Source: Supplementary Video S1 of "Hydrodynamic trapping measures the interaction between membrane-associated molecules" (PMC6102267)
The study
The authors place a glass micropipette (inner tip diameter a few µm) just above a supported lipid bilayer on glass, apply negative pressure to draw liquid into the tip, and use the flow's drag on proteins protruding from the bilayer to study how membrane-anchored molecules interact. The system is cell-free.

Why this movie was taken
It is the basic demonstration of the method with one globular protein, streptavidin, anchored to biotinylated lipids in a POPC bilayer. The grey signal is the Alexa Fluor 647 label on streptavidin; brighter means more labelled protein. It is a single fluorescence panel seen from above. The red label gives the pressure applied through the pipette in kPa (0 = off); the methods list settings of about -3, -10 and -19 kPa for the experiments. The white clock gives time in seconds, from 0 to 2250 s; images are about 15 s apart. Scale bar 10 µm.

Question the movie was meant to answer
Does the distribution of streptavidin on the bilayer change with the applied pressure, and if so where, how much and how quickly?

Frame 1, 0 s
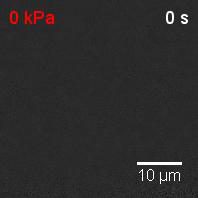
Streptavidin, a compact tetramer about 5 nm across, is tethered here to biotinylated lipids in a POPC bilayer supported on glass. POPC is fluid at room temperature, and a thin water layer usually separates such bilayers from the glass, so the lipid anchors can diffuse sideways and carry the protein with them. The biotin bond is extremely strong, which makes detachment unlikely over this movie. Each protein probably holds two, perhaps three, lipids. It probably moves at around a square micrometre per second, as another lipid-anchored protein does in glass-supported bilayers (PMC5031801).

The experiment will draw liquid into a pipette held just above the membrane. Flow converging on the tip should drag the protruding proteins along the bilayer, while diffusion and, once they crowd, repulsion between neighbours push them apart. Where these balance should reveal how the molecules interact.

At 0 kPa there is no applied suction, so thermal motion alone should set the arrangement. The Alexa 647 signal is low and even, with no patch or gap marking a tip, which fits streptavidin spread uniformly. The evenness is weak evidence, however: the images appear to have been scaled to the pre-suction field, which would flatten any fixed pattern already present. A single frame also cannot show mobility: immobile protein laid down evenly would look the same. The response to flow will tell them apart.

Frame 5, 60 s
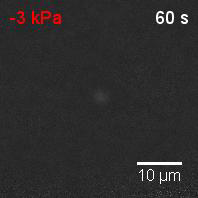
Streptavidin has begun to gather at one place, which is presumably beneath the pipette tip. The layer stayed even through 45 s without suction. In the first image at -3 kPa (60 s), a faint patch of extra Alexa 647 signal about 3 µm wide has appeared, so the build-up took no more than about 15 s. The inflowing liquid is probably dragging the tethered proteins inward from all sides. A force of only a few femtonewtons per protein, acting over a micrometre, does work comparable to thermal energy, so gentle flow can bias their diffusion.

This response favours mobile protein over the immobile layer I left open. The enrichment is small and blurred at its edges, as expected when diffusion opposes drag and crowding is still slight. No depleted ring is visible, probably because the supply comes from a wide area. Bilayer deformation toward the tip could also raise the signal; continued growth and spreading back without suction would argue for transport.

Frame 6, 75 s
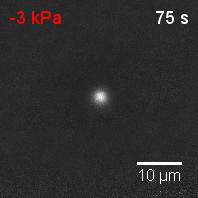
Streptavidin is now piling up quickly beneath the presumed tip, because drag brings protein in faster than diffusion carries it away. At an unchanged -3 kPa, the faint patch has become an intense, round peak on the same centre within 15 s, about four to five times brighter than the surrounding layer on the displayed scale. Its core is still only about 3 µm wide, with a soft skirt. The symmetry fits flow converging from all sides, with the sideways drag vanishing on the tip axis, where protein collects.

The patch is being fed by its neighbourhood: the signal about 4-9 µm from the centre has dropped by roughly 6-7%, a shallow, broad deficit that fades farther out. At about 1 µm²/s, streptavidin can wander roughly 8 µm in 15 s, so a wide area shares the loss and no sharp ring forms. Gain at the centre with loss around it favours transport over lifting of the bilayer, which would brighten the centre without emptying the surround.

The centre is still peaked rather than flat, so there is no sign yet that crowding limits packing, although display saturation could hide this.

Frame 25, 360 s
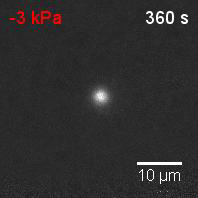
Streptavidin has settled into a near-steady distribution: about as many proteins now diffuse out of the patch as drag carries in. At constant -3 kPa, the peak brightens and broadens slightly until about 105-120 s, so most of the accumulation takes under a minute. It then holds its place and its visible 3.5-4 µm width through 360 s. Its brightness drifts down by roughly a tenth towards 345-360 s, more than the flicker between images but without a change in width. A slight weakening of drag could do this, as could a change in imaging.

Individual proteins probably keep exchanging with the surroundings. In a dilute layer, the steady profile would reflect the work done against drag: roughly fivefold enrichment would need only about 1.6 times thermal energy, while crowding would add an outward push. The fivefold figure assumes that zero on the display means no protein.

The shallow deficit around the patch at 75 s has refilled, close to the patch by about 120 s and farther out by about 250 s. That is expected once net uptake stops and diffusion restores the surround, so exhausted supply is an unlikely reason for the halt. The plateau also argues against continued irreversible clumping or progressive membrane lifting, although saturation or bleaching could hide slow growth. A stronger pull should shift the balance toward a denser or wider patch.

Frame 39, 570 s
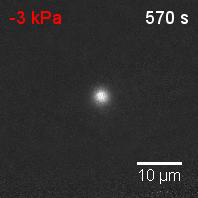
Streptavidin stays close to its steady distribution at -3 kPa. From 360 to 570 s the patch keeps its centre, its visible width of roughly 3.5-4 µm and its peaked profile. Its brightness rises by about a tenth to a broad maximum near 525 s and falls back by 570 s, slower than the flicker between images. Because enrichment depends exponentially on drag in a dilute layer, a change in flow of several per cent, for instance from a slightly moving tip, could cause such a swing; a focus or illumination change could too.

The length of this hold is informative. At about 1 µm²/s, a protein should cross the patch in a few seconds, so the plateau since about 120 s spans probably a hundred or more such crossing times. That makes a true balance between drag and diffusion more convincing than a slow approach to one. It also weakens slow membrane deformation and progressive clumping further, since both would be expected to change the patch in one direction.

Steadiness alone does not prove exchange: a clump that stopped growing would look the same. A reduction in suction would separate these, because freely exchanging protein should leave promptly.

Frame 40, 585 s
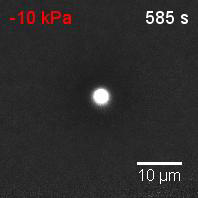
Streptavidin is being driven much more strongly into the patch, because the step from -3 to -10 kPa should raise flow, and so drag per protein, about threefold. Within one 15 s interval the soft peak becomes an intense disc about 3.7 µm across, on the same centre and with a steeper rim. The layer around it is clearly depleted, much more deeply than during the first build-up at -3 kPa: the signal falls by nearly a fifth at 4-6 µm from the centre and the deficit can be followed to about 14 µm. Inward drift is outrunning diffusive resupply from farther out.

The signal lost from this surround is roughly three times the gain displayed in the disc. If protein simply moved inward, most of the newly gathered protein is hidden by display saturation. That local loss alongside the gain strongly supports sideways transport over membrane lifting alone.

In a dilute layer, enrichment rises exponentially with drag, so fivefold at -3 kPa would extrapolate to roughly 200-fold here. Crowding would probably intervene first, pushing proteins outward. The flat top cannot show this, because the display is saturated.

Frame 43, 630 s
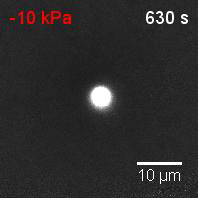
Streptavidin keeps streaming into the patch at constant -10 kPa, but its net gain is slowing. The saturated disc widens from about 3.8 to 5 µm, with the largest step in the first 15 s and smaller ones after, while its centre stays put. Drag still exceeds the outward flux, but the balance is closing.

Supply probably sets the pace. Filling 20 µm² to, say, fifty times the resting density would take all the protein within about 18 µm, and at about 1 µm²/s diffusion from that distance needs over a minute. Consistent with this, the dark surround seen at 585 s has become broader and less distinct, as if the deficit were spreading outward, though the change is faint.

Crowding may also contribute: as the centre nears its packing limit, newcomers must settle at the edge and widen the patch. However, a taller dilute peak would also widen above the display's saturation level, so growth alone does not demonstrate repulsion.

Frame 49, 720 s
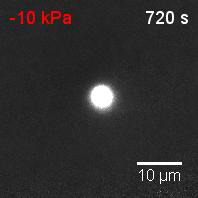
Streptavidin is approaching a new balance at -10 kPa, with outward flux from the patch nearly matching what drag brings in. The saturated disc widens from about 5.0 to 5.6 µm, mostly by about 675 s, with ever smaller steps.

The surround no longer behaves the same on all sides. On one side a bright skirt of extra protein extends several micrometres beyond the disc, while the opposite side is still depleted by about a tenth. A tilted or off-centre pipette, giving uneven flow, is one likely reason. Farther out, the broad deficit has started to refill, so diffusion is now replacing protein there faster than the patch removes it.

This weakens my view that supply sets the pace, at least at this stage. With the protein of an extensive bilayer to draw on, delivery to an irreversible trap should fall only gradually, perhaps by a third between 45 and 135 s after the step. The widening slows far more than that, so proteins are probably diffusing back out, helped by repulsion if the centre is crowded. Irreversible clumping becomes less likely.

The disc edge is only a brightness contour, so slow gains inside it remain hidden. Compared with -3 kPa, the patch is wider, showing that suction sets the distribution.

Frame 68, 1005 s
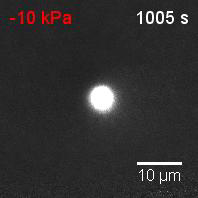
Streptavidin is close to balance at -10 kPa. The saturated disc widens only from about 5.6 to 5.9 µm over 285 s, far slower than after the step, and not steadily: most of the early gain comes by about 800 s, the width then holds near 5.7 µm, and a last small rise comes around 975-1005 s.

That last rise comes as the patch centre shifts by about 0.2-0.3 µm. A slightly moving tip could change both the position and the drag, so the rise need not mean that protein is still being gained at a constant flow. Stage or focus drift could look similar.

An irreversible trap should have taken up roughly as much protein again as in the first 150 s, nearly doubling the area at fixed packing. The disc area grows by only about 12-14%, which favours proteins leaving again, though density changes inside are hidden by saturation. The surround agrees: its broad deficit has largely refilled, as expected once the patch stops drawing net protein. The lopsidedness persists, with a bright skirt on one side and a layer still about a tenth below its resting signal on the other.

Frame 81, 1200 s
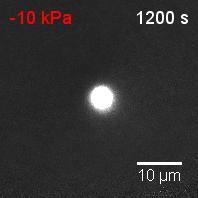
Streptavidin now appears balanced at -10 kPa, with proteins leaving the patch about as fast as drag delivers them. The saturated disc, about 5.9 µm wide at 1005 s, settles at about 5.7-5.8 µm through 1200 s on the same centre, with its soft skirt. The slight narrowing undoes the small rise around 1005 s and is close to the flicker between images, so I do not read it as a major net loss.

The surround is steady too. It stays richer on one side of the disc and about a tenth below its resting signal on the other, and neither side changes much. A constant but uneven inflow could hold such a pattern; an expanding or refilling deficit could not.

An irreversible trap fed from a wide bilayer should have gained very roughly 40% more protein in this interval, pushing the edge past 6 µm at fixed packing. No such growth appears, which again favours exchange. A steadily descending tip is also less likely, since its drag should keep rising. Bleaching could offset slow gains, however, and the density inside remains hidden by saturation.

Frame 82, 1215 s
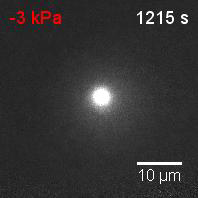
Streptavidin is now escaping from the patch, because the drop from -10 to -3 kPa should cut drag about threefold and leave diffusion, helped by any crowding pressure, as the stronger flux. Within one 15 s interval the saturated disc shrinks from about 5.8 to 5.0 µm across, and a broad halo of Alexa 647 signal appears around it. The halo falls off smoothly, with a characteristic radius of about 8 µm, and can be followed to about 14 µm. At about 1 µm²/s, protein released for 15 s should give just such a profile, so lateral diffusion explains the reach without detachment. The halo is stronger on the side where the skirt was already richer.

This is the reduced-suction test I asked for at 570 s. Protein lost from the disc and gained outside it shows that much of the gathered streptavidin is mobile, not locked in an irreversible clump, and membrane relaxation alone would not produce the halo.

The halo also gives a rough measure of what saturation hid: the surround gains about six times the signal that the disc visibly loses. The dense patch therefore probably averaged at least about ten times the resting signal, if little of the gain came from farther away.

The core is still saturated and wider-based than the earlier -3 kPa patch, so the layer is probably still relaxing. Further shrinkage toward that profile would show full reversibility; a persistent excess would suggest some retained protein.

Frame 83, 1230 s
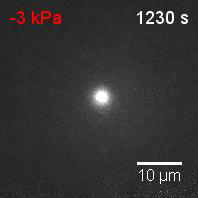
Streptavidin is still leaving the patch at -3 kPa, and the protein already released is thinning out across the bilayer. In this second 15 s interval the saturated disc shrinks from about 5.0 to 3.7 µm across, and its rim softens, as expected if a crowded core is relaxing toward the peaked profile seen earlier at this pressure.

The halo becomes broader and flatter: its extrapolated central strength falls by about half while the area it covers roughly doubles, and it now reaches most of the imaged field. A pulse spreading in two dimensions halves its central density when its spreading time doubles, so diffusion at about 1 µm²/s explains this, provided the patch now feeds it more slowly. The total signal in the surround hardly changes, so the protein is spreading along the membrane rather than vanishing. The strongest release therefore probably came in the first 15 s, when density and any repulsion were highest. Detachment into the pipette is not needed.

The patch remains wider than the earlier -3 kPa plateau and holds well over half as much signal again. Its core is still saturated, so relaxation is incomplete and a retained fraction cannot yet be excluded.

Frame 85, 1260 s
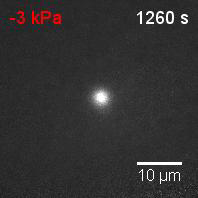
Streptavidin is still draining from the patch at -3 kPa, but more slowly, as outward diffusion comes closer to matching the weaker inward drag. The bright disc narrows from about 3.7 to 3.1 µm over 30 s, against more than a micrometre in the previous 15 s, and its fully saturated core shrinks to little over 1 µm. Its rim grades more gently into the skirt, so the profile is again peaked rather than flat-topped, consistent with crowding easing in the centre.

The released protein now forms a faint, very broad rise with no distinct edge, still about a fifth above the resting signal a few micrometres from the patch and less farther out. While that surround stays enriched, drag probably returns some of it, which would explain why relaxation outlasts the few seconds needed to diffuse across the patch. Slow release of a partly clumped fraction could give a similar tail.

The patch is still wider and brighter than on the first -3 kPa plateau. A stable profile matching that plateau would be firmer evidence of reversibility.

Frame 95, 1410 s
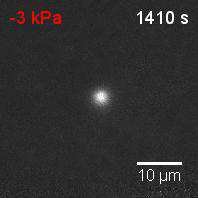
Streptavidin has nearly reached a new balance at -3 kPa, with drag inward and diffusion outward again almost matched. The remaining saturated core mostly breaks up by about 1305 s, roughly 90 s after the drop. The patch then keeps its centre, peaked profile and visible width of about 3.5-4 µm through 1410 s, while its excess signal falls by a further 8% or so, beyond the flicker between images.

The slow tail fits a patch that exchanges quickly with its surroundings and amplifies their density by a roughly constant factor when dilute. As the released protein spreads, its local density falls about inversely with time, and the patch should follow it down. The surround also darkens slightly, as this predicts, although bleaching could add to both changes.

The patch now resembles the first -3 kPa plateau, the firmer evidence I wanted at 1260 s: the distribution depends mainly on present suction, not on past crowding. A large clumped fraction is therefore unlikely; removing suction would test for a small one.

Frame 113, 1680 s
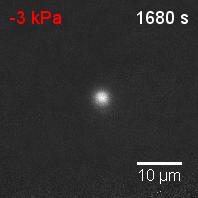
Streptavidin holds its restored balance at -3 kPa: drag inward and diffusion outward appear matched, and the patch keeps its peaked profile and visible width of about 3.5-4 µm from 1410 to 1680 s. Its excess signal declines only slightly, by about 5%, and the surround by about 3%, back to the level seen before the strong pull.

This paired decline fits the last of the released protein spreading away. By 465 s after the pressure drop, protein moving at about 1 µm²/s should have spread some 40 µm, beyond the imaged field, so the local excess that was feeding the patch is probably almost gone. A large clumped fraction dissolving over minutes should have kept dimming the core more strongly, and none is visible. A small, permanently stuck fraction remains possible. Bleaching could contribute to the decline, but can only be weak over this interval.

The patch centre also shifts by about 0.2 µm, mainly around 1425-1440 s. If the tip moved, the protein followed easily; stage drift would look the same, since the even layer offers no fixed landmark. The repeated plateau supports a distribution set by present suction, with freely exchanging protein as the simplest explanation.

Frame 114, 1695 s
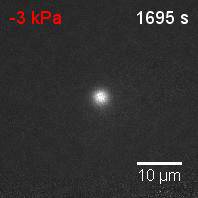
This frame gives no new evidence about streptavidin after 1680 s. Apart from its clock, the image labelled 1695 s is an exact repeat of the one labelled 1305 s, taken about 90 s after the pressure drop, when the patch was still relaxing. An exact match, noise included, cannot come from a second exposure, so footage has been repeated here.

The apparent events in this step are therefore not biology. The patch centre jumps back by about 0.3 µm, and the core and surround brighten slightly together, only because the repeated image still contains the surplus protein released after the strong pull. Neither a tip shift nor a renewed gain of protein is needed. The last genuine state seen is the -3 kPa balance at 1680 s: a peaked patch about 3.5-4 µm wide in a layer back at its resting level.

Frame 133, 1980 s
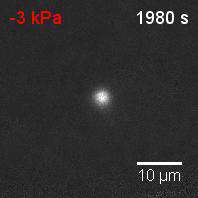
Streptavidin's state between 1695 and 1980 s cannot be read from this stretch, because its images are exact repeats, in order, of those from 1305 to 1590 s. The patch therefore seems to live through the same history again: its core and surround fade slightly as released protein spreads away, and its centre shifts by about 0.3 µm, just as in the first showing.

This apparent second hold does not add to the evidence for balance. It cannot be counted as nearly five more minutes without clumping, as a test of tip tracking or as a test for bleaching. The genuine evidence at this pressure remains the relaxation and plateau seen up to 1680 s, in which the patch came back to a peaked profile about 3.5-4 µm wide. That record already argues against a large clumped fraction; a small or slowly released one would need suction to be turned off.

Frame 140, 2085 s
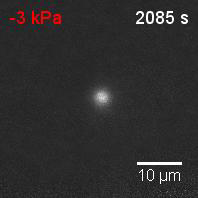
Streptavidin in the patch has lost part of its peak at the same labelled -3 kPa. The 2085 s image is new, but those labelled 1995 to 2070 s repeat 1605 to 1680 s, so the last genuine state before it is the one labelled 1680 s and the true interval between the two is uncertain. Against that state, the peak is about a fifth dimmer, the profile is about 5% broader, and the total signal within 3 µm falls by about 10%, while the centre stays put and the surround changes very little.

If this is real loss of protein, little is needed to cause it. Using the rough fivefold, dilute-layer estimate, a 10% drop in drag would lower the peak by about 15%, so a small weakening of suction or rise of the tip could do it. Exchanging protein would readjust within seconds. However, no halo of released streptavidin is visible around the patch, and a broader, lower peak with most of its total kept is also what slight defocus would give. One dimmer image does not establish a net release. Continued dimming would point to weaker drag, while recovery would point to flicker.

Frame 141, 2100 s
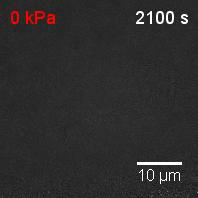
Streptavidin has dispersed back into the bilayer, because with suction off (0 kPa) no inward drag opposes diffusion. The patch, still peaked and about 3.5-4 µm wide at 2085 s, is gone within one 15 s interval by the clock. In its place is a barely visible, flat-topped rise, only 2-3% of the former peak excess, that fades out some 12-14 µm from the old centre. No compact remnant stays at that centre.

Free diffusion is fast enough. At about 1-2 µm²/s, a patch this size should lose at least 95% of its central excess in 15 s, leaving a faint, broad rise like the one seen. This release is much fainter than the halo at 1215 s because far less protein was gathered than at -10 kPa. The slow tail after 1215 s is absent, as expected without residual drag to hold protein back.

This is the test for retained protein: any stuck or clumped fraction must be below detection. Membrane relaxation alone could also erase a patch, but would not put protein into the surround. The dimming at 2085 s can no longer be tested at constant suction.

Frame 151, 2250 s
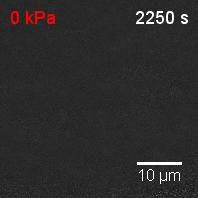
Streptavidin becomes evenly spread with suction off, because thermal diffusion alone now sets its arrangement. The faint, broad rise left at 2100 s is weaker and flatter at 2115 s and cannot be distinguished by about 2145 s, as expected for mobile protein mixing into a large bilayer. No patch re-forms through 2250 s, and no clear remnant or hole marks where the tip drew protein in; any dip there is only about 2% and within the unevenness of the field. The whole layer may be very slightly dimmer, but this is close to the flicker; bleaching could explain it.

The evenness suggests that neither crowding nor flow left visible lasting clumps or bilayer damage. It cannot exclude slight protein loss into the pipette, since diffusion from the wider bilayer would refill the area.

Across the movie, then, suction reversibly sets a local balance between drag and diffusion: protein gathers within seconds to minutes, more strongly at higher suction, and disperses when suction falls. Whether repulsion shapes the dense patch remains unresolved, because display saturation hid its core.

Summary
Streptavidin is tethered to lipids in a fluid bilayer, so it can diffuse sideways while flow toward the pipette drags it inward. With suction off (0-45 s), the protein looks evenly spread, although the images appear to have been scaled to this field. At -3 kPa it begins gathering at one spot, presumably under the tip, by 60 s, and the surround is slightly depleted at 75 s. By about 105-120 s it reaches a near-steady, peaked patch 3.5-4 µm wide, where inward drag appears to match outward diffusion. At -10 kPa (585 s) the patch intensifies within 15 s and the layer 4-6 µm away loses nearly a fifth of its signal. The saturated disc widens to about 5.0 µm by 630 s and 5.6 µm by 720 s, then stays near 5.7-5.9 µm, in a lopsided surround that is richer on one side. When suction returns to -3 kPa (1215 s), protein escapes as a halo with a characteristic radius of about 8 µm, traceable to about 14 µm, and most of the saturated core is gone by 1305 s. A patch like the first one is nearly settled by 1410 s and holds to 1680 s. The images labelled 1695-2070 s are exact repeats of 1305-1680 s and carry no new information. With suction off at 2100 s, the patch disperses within 15 s, leaving a faint broad rise that is gone by about 2145 s; the layer then stays even through 2250 s.

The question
Yes: streptavidin's distribution changes with pressure, mainly beneath the presumed tip. The movie answers where and roughly how quickly, but only partly how much. Compare 0, 585, 1215, 1680 and 2250 s. The first response to each step appears within one 15 s interval. Settling takes about 60 s at first -3 kPa, two to four minutes at -10 kPa, and about 90 s or more after the drop. At -3 kPa the patch is roughly five times brighter than the layer on the displayed scale, with slow swings of about a tenth. At -10 kPa saturation hides the peak, but the signal released afterwards implies that the patch held roughly six times more protein than at -3 kPa and averaged at least about ten times the resting signal. These figures assume a linear display and little protein arriving from outside. Return to the same -3 kPa patch and then an even layer shows reversibility. Because of the repeated stretch, the true length of the second -3 kPa hold is uncertain. One run cannot show variability.

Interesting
1. The widening at -10 kPa nearly stops, and the depleted surround refills. Protein is probably leaving as fast as it arrives, perhaps because crowding pushes it outward. I am fairly confident of a near-balance, but not of repulsion, since a taller dilute peak would also look wider. Unsaturated radial profiles at several pressures and starting densities would test this; a dilute layer should keep the same normalised profile at fixed pressure.

2. Dispersal is slower from -10 to -3 kPa than from -3 to 0 kPa. Residual drag may recapture released protein, but the first patch also held far more protein, and weak attraction could slow release. My confidence in recapture is moderate. Switching directly from -10 to 0 kPa, with faster imaging, would separate these.

3. The depletion (faint at 75 s, clear at 585 s) and the halo (1215 s) show that nearby membrane supplies and takes back protein, and the halo spreads as expected for about 1 µm²/s. The surround becomes lopsided at -10 kPa, perhaps because the inflow is uneven, for example from a tilted pipette; this is a guess. Bleaching a ring around a steady patch would show exchange, imaging with the pipette turned would test the asymmetry, and photon-calibrated totals would reveal any loss into the pipette.

